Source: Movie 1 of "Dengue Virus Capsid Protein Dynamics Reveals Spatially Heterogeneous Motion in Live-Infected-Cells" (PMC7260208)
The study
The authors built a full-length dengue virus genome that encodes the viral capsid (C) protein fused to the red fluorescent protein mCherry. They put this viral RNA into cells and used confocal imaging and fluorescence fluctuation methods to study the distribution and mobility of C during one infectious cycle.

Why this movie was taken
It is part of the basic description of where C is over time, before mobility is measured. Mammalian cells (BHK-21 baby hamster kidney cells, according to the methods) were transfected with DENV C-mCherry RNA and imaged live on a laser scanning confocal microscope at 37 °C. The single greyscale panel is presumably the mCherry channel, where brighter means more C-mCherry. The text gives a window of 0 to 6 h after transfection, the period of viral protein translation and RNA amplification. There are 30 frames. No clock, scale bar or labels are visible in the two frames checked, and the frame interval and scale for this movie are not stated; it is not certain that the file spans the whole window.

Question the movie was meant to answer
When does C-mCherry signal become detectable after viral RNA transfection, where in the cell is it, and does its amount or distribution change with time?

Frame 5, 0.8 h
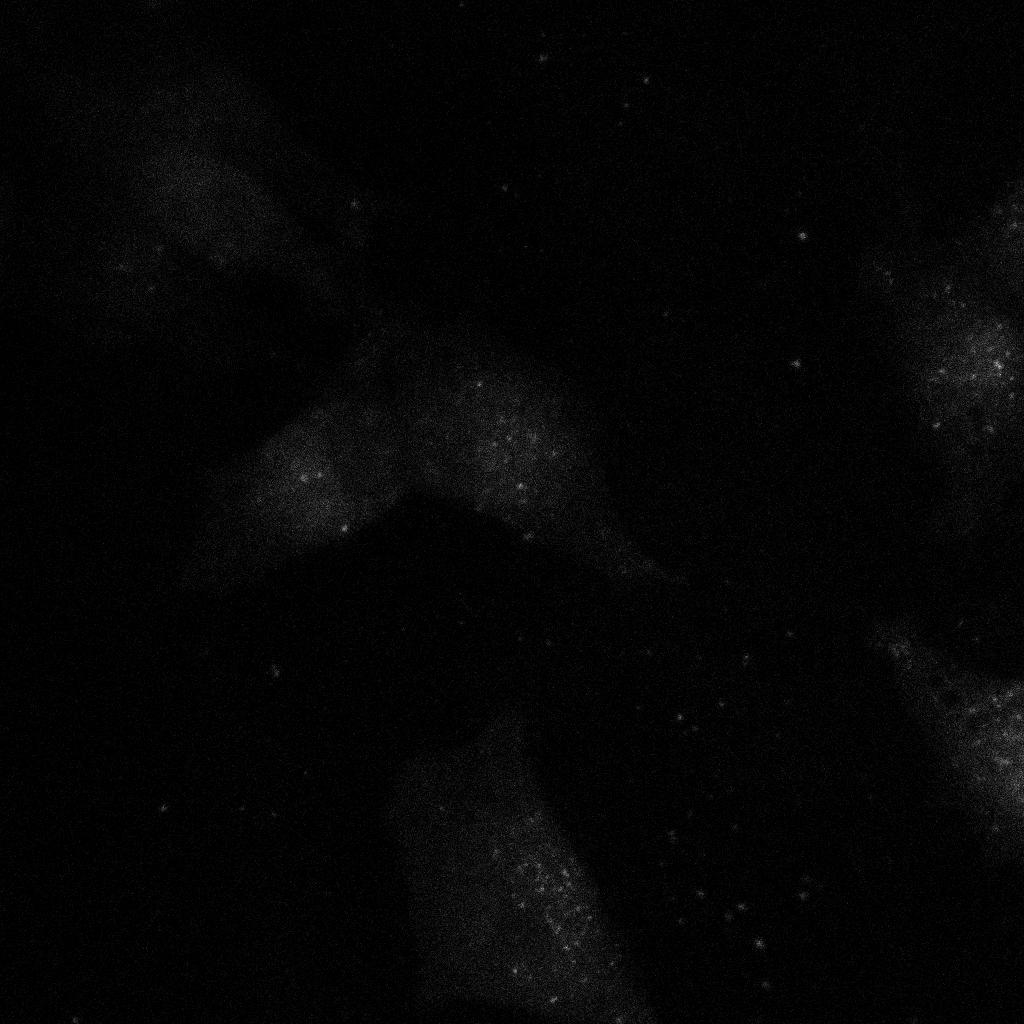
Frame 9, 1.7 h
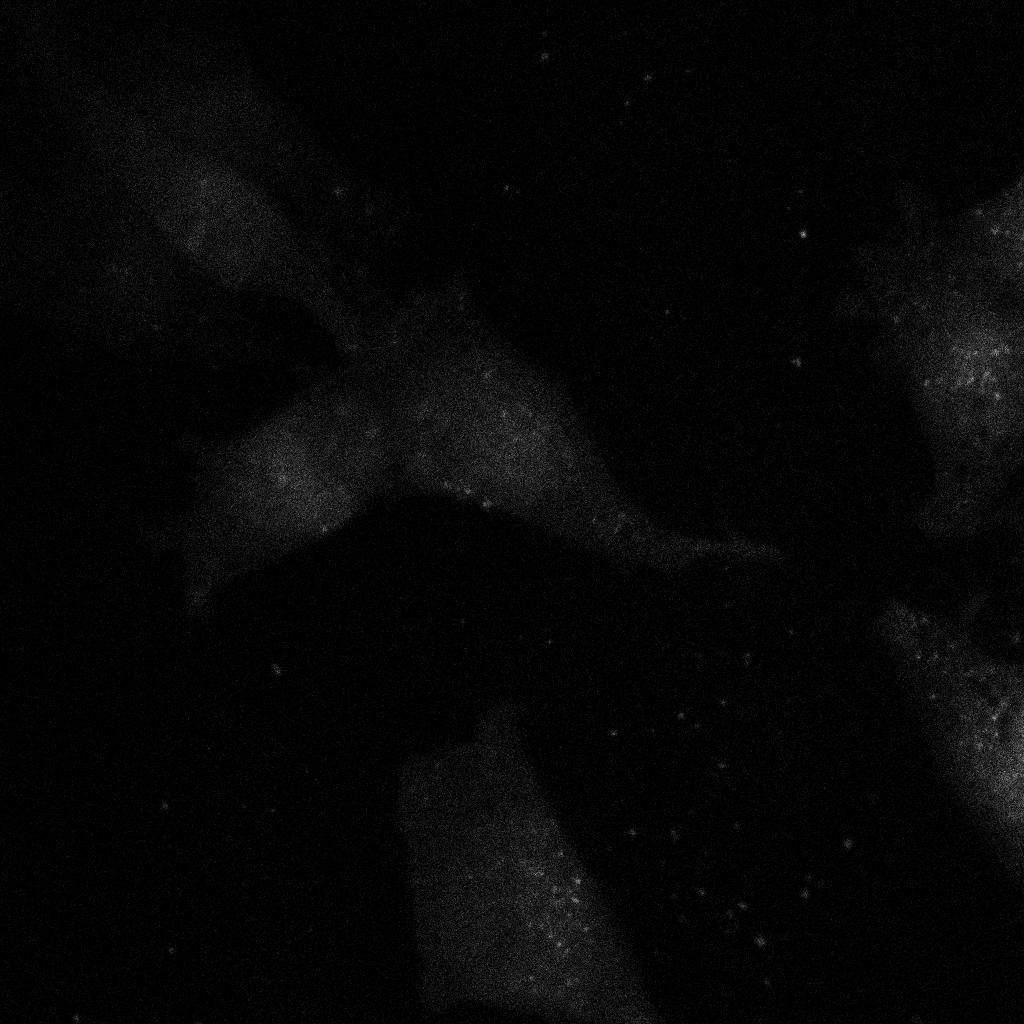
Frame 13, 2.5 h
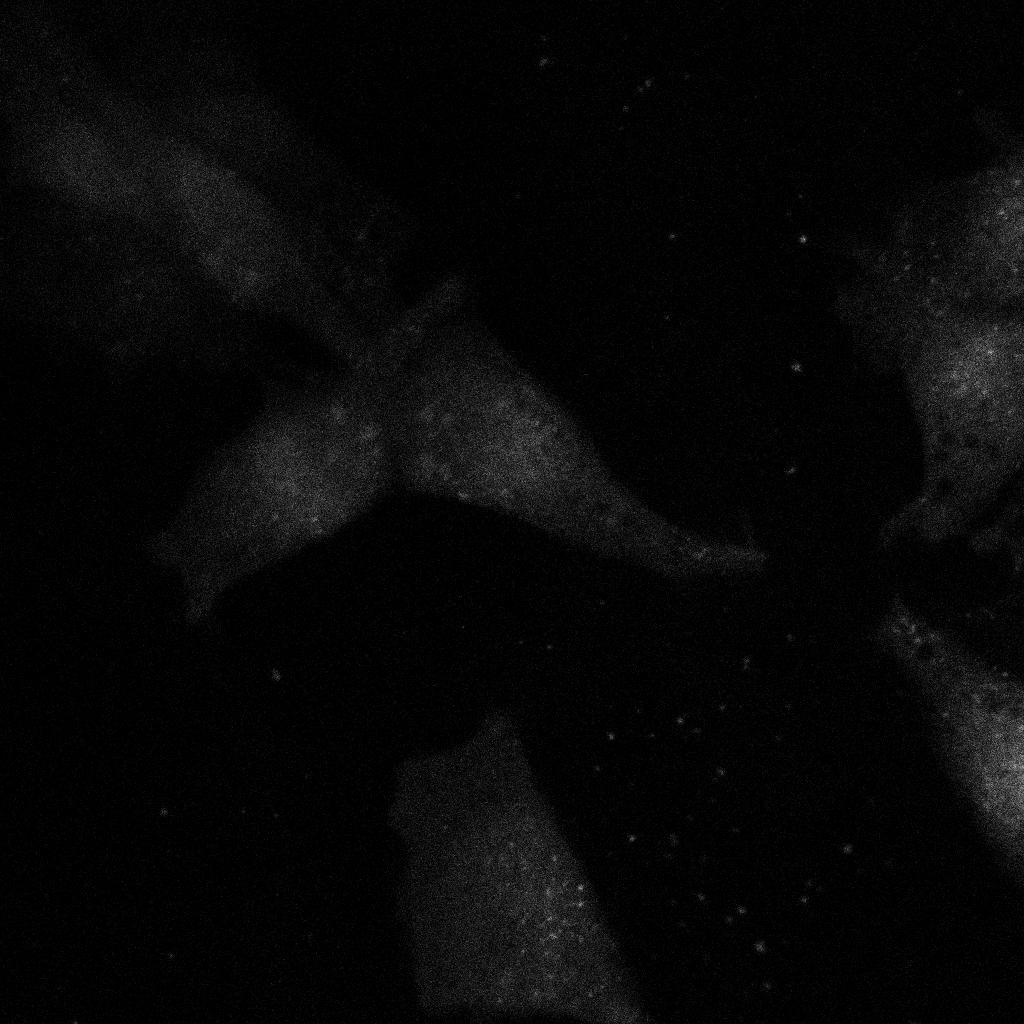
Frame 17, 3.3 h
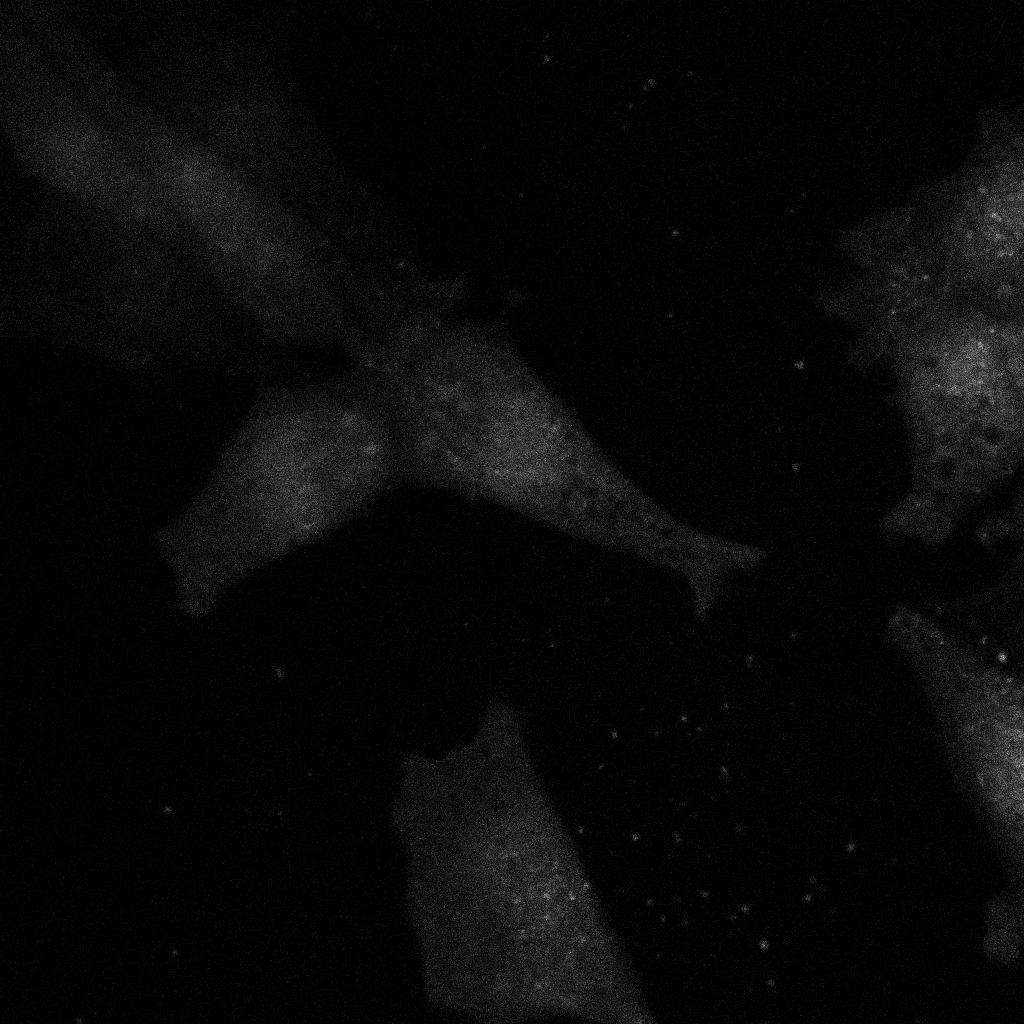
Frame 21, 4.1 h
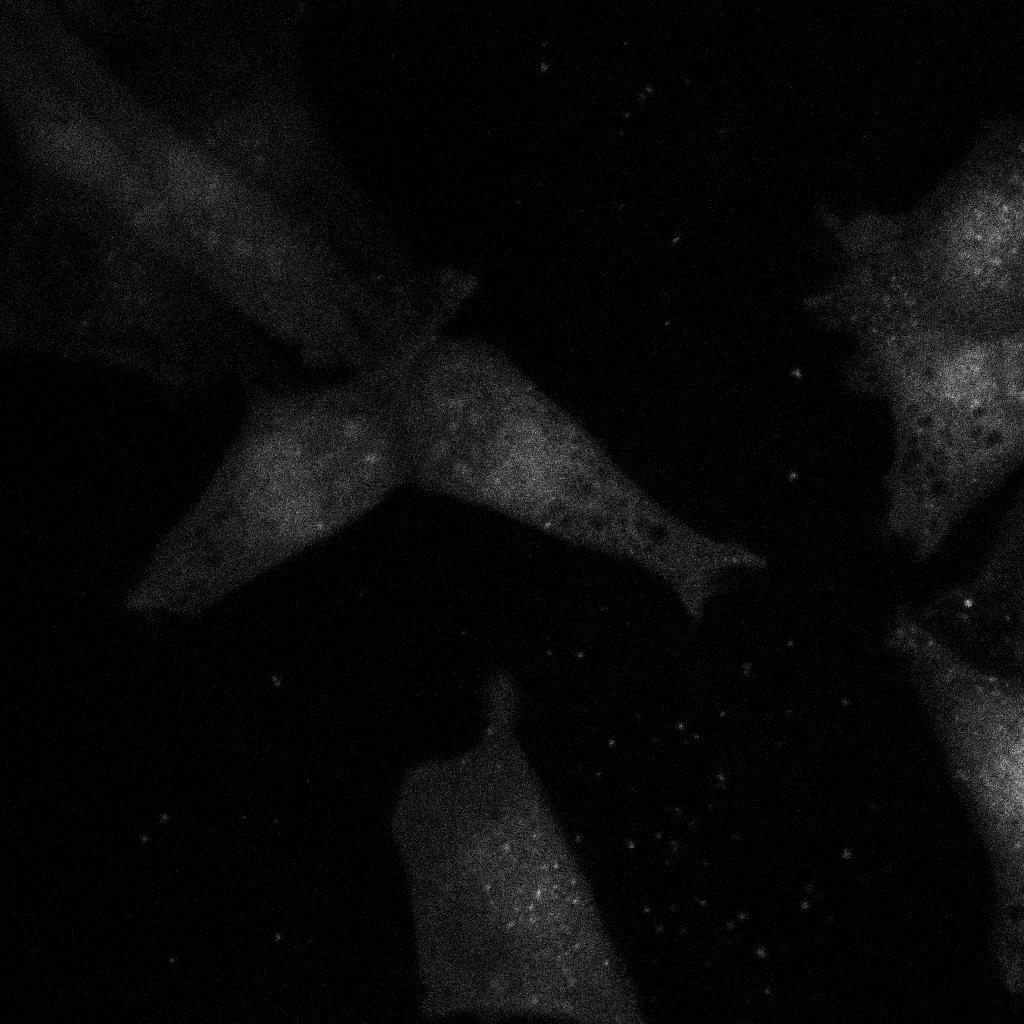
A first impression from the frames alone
Every cell brightens together, with no obvious non-expressing cell. Seen: the diffuse haze rises gradually in all followed cells and no cell jumps ahead of or clearly fails to follow the others. Established: transfection usually gives variable dose and some untransfected cells, so strong heterogeneity would be expected from viral RNA expression. Inference: either delivery was very efficient and early translation dominates, or part of the shared rise is a general cell response such as light-induced autofluorescence or thickening as cells reshape. This bears directly on whether the signal can be read as C-mCherry.

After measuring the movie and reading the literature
Cells brighten together, but far from equally
In one movie, 7 of 7 well-seen cells brighten together about 2- to 4-fold and no cell stays completely flat, but dimmer neighbours remain several-fold weaker and the two sharpest steps match imaging changes rather than the virus.

The test that would settle the cause, a mock-transfected time-lapse, does not exist for this paper's movie set. What follows is one field.

All cells do brighten. With puncta removed, 7 of 7 bright cells gain 1.85- to 4.2-fold from frame 5 to frame 30. The detector is not responsible: the noise slope is constant over these frames, debris rises only 1.2-1.3-fold, and empty field does not rise.

They do not brighten equally. Three areas stay several-fold dimmer. I first thought one, a flat cell at upper left, failed to follow. A check of three patches went against that: nucleus and perinuclear signal plateau, but its edge keeps rising. So no cell is clearly non-rising, as the first reader said, yet levels differ greatly. Whether the dim cell expresses weakly or is thin is untested.

Part of the unison is optical. At frames 4 to 5, 7 of 7 cells jump 1.6-2.0-fold while noise collapses and the image sharpens, which suggests heavier averaging and refocusing. At 24 to 25, 4 of 7 rise and 3 of 7, all at the right edge, fall, as a focus or tilt change would give.

The same two steps appear in the paper's Figure 2. Its fluctuations match four of the cells, even without the larger late step, but not the three edge cells. I infer that Figure 2 comes from part of this movie, that the movie covers about 1.5-5.4 h, and that 'detected at 1.5 h' is its first frame. The jump near 2 h then coincides with an imaging change and should not be read as a burst of synthesis. Onset synchrony cannot be judged, because signal is present from the start.

Is the signal capsid? Probably (about 75%). Nuclear foci appear in 3 of 7 cells and droplet-like holes in the central pair and an edge cell, resembling Figure 1, and the authors report minimal autofluorescence in non-transfected cells. Against this, the lower cell brightens without clear nucleolar foci, dim cells rise too, and 2 of 7 cells extrapolate to zero signal before RNA was added, so a baseline is likely in some.

The nearest result is the source paper's Figure 2, which already plots the rise. Broad expression levels are known for lipid-delivered mRNA and for dengue RNA in infected cells. What is left is an imaging caveat and a per-cell view, of modest interest.

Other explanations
1) General or light-induced autofluorescence causes most of the rise: about 13%. For: everything rises, including dim cells; no mock movie; baseline suggested in 2 of 7; lower cell lacks clear foci. Against: dim cell gains only about 2-7 grey levels under the same light versus 27-64 in bright cells, though it may be thinner; foci in 3 of 7 nuclei; paper's RICS control.
2) Reshaping, thickening or focus drift: contributes for certain at 4-5 and very likely at 24-25; as main cause about 12%. Against: rise continues between the steps, and thresholded area of the pair is nearly steady from frame 20 while mean still grows.
3) Gain, laser or display change in frames 5-30: under 5%. Frames 1-4 are not comparable with later ones.
4) Dim cell is expressing but thin, versus weakly or non-expressing: not separable, about even.

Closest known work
Nearest: PMC7260208 (source, opened). Same experiment and rise, plotted as a mean in Fig 2; left over are the per-cell comparison and the coincidence of Fig 2's steps with imaging changes. PMC4169511 (opened, passages): single-cell GFP courses after mRNA lipoplex delivery, onset about 3.1 h with width 1.5 h and lognormal levels; same delivery type, non-viral mRNA; this movie cannot test onset spread because signal is already present. PMC5826272 (opened, passages): dengue RNA varies widely between infected cells; RNA by sequencing, not live protein. PMC2760139 (abstract seen in search; opening it gave no matching passage): C on lipid droplets.

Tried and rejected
My own first reading that the dim flat cell fails to follow: withdrawn, since its edge patch keeps rising. Gain drift in frames 5-30 (flat noise slope). Uniform illumination change at 24-25 (3 of 7 cells fall). Early claim that most cells extrapolate to before RNA addition: narrowed to 2 of 7 clearly after puncta removal. Nucleolar spot score as a per-cell test: separated cells in single frames (0.54-0.65 pair, 0.29 lower) but not cleanly in aligned averages (lower 0.32-0.41, pair 0.27-0.71), so absence of nucleoli in the lower cell rests on eye. The score in the dim nucleus is too noisy to use.

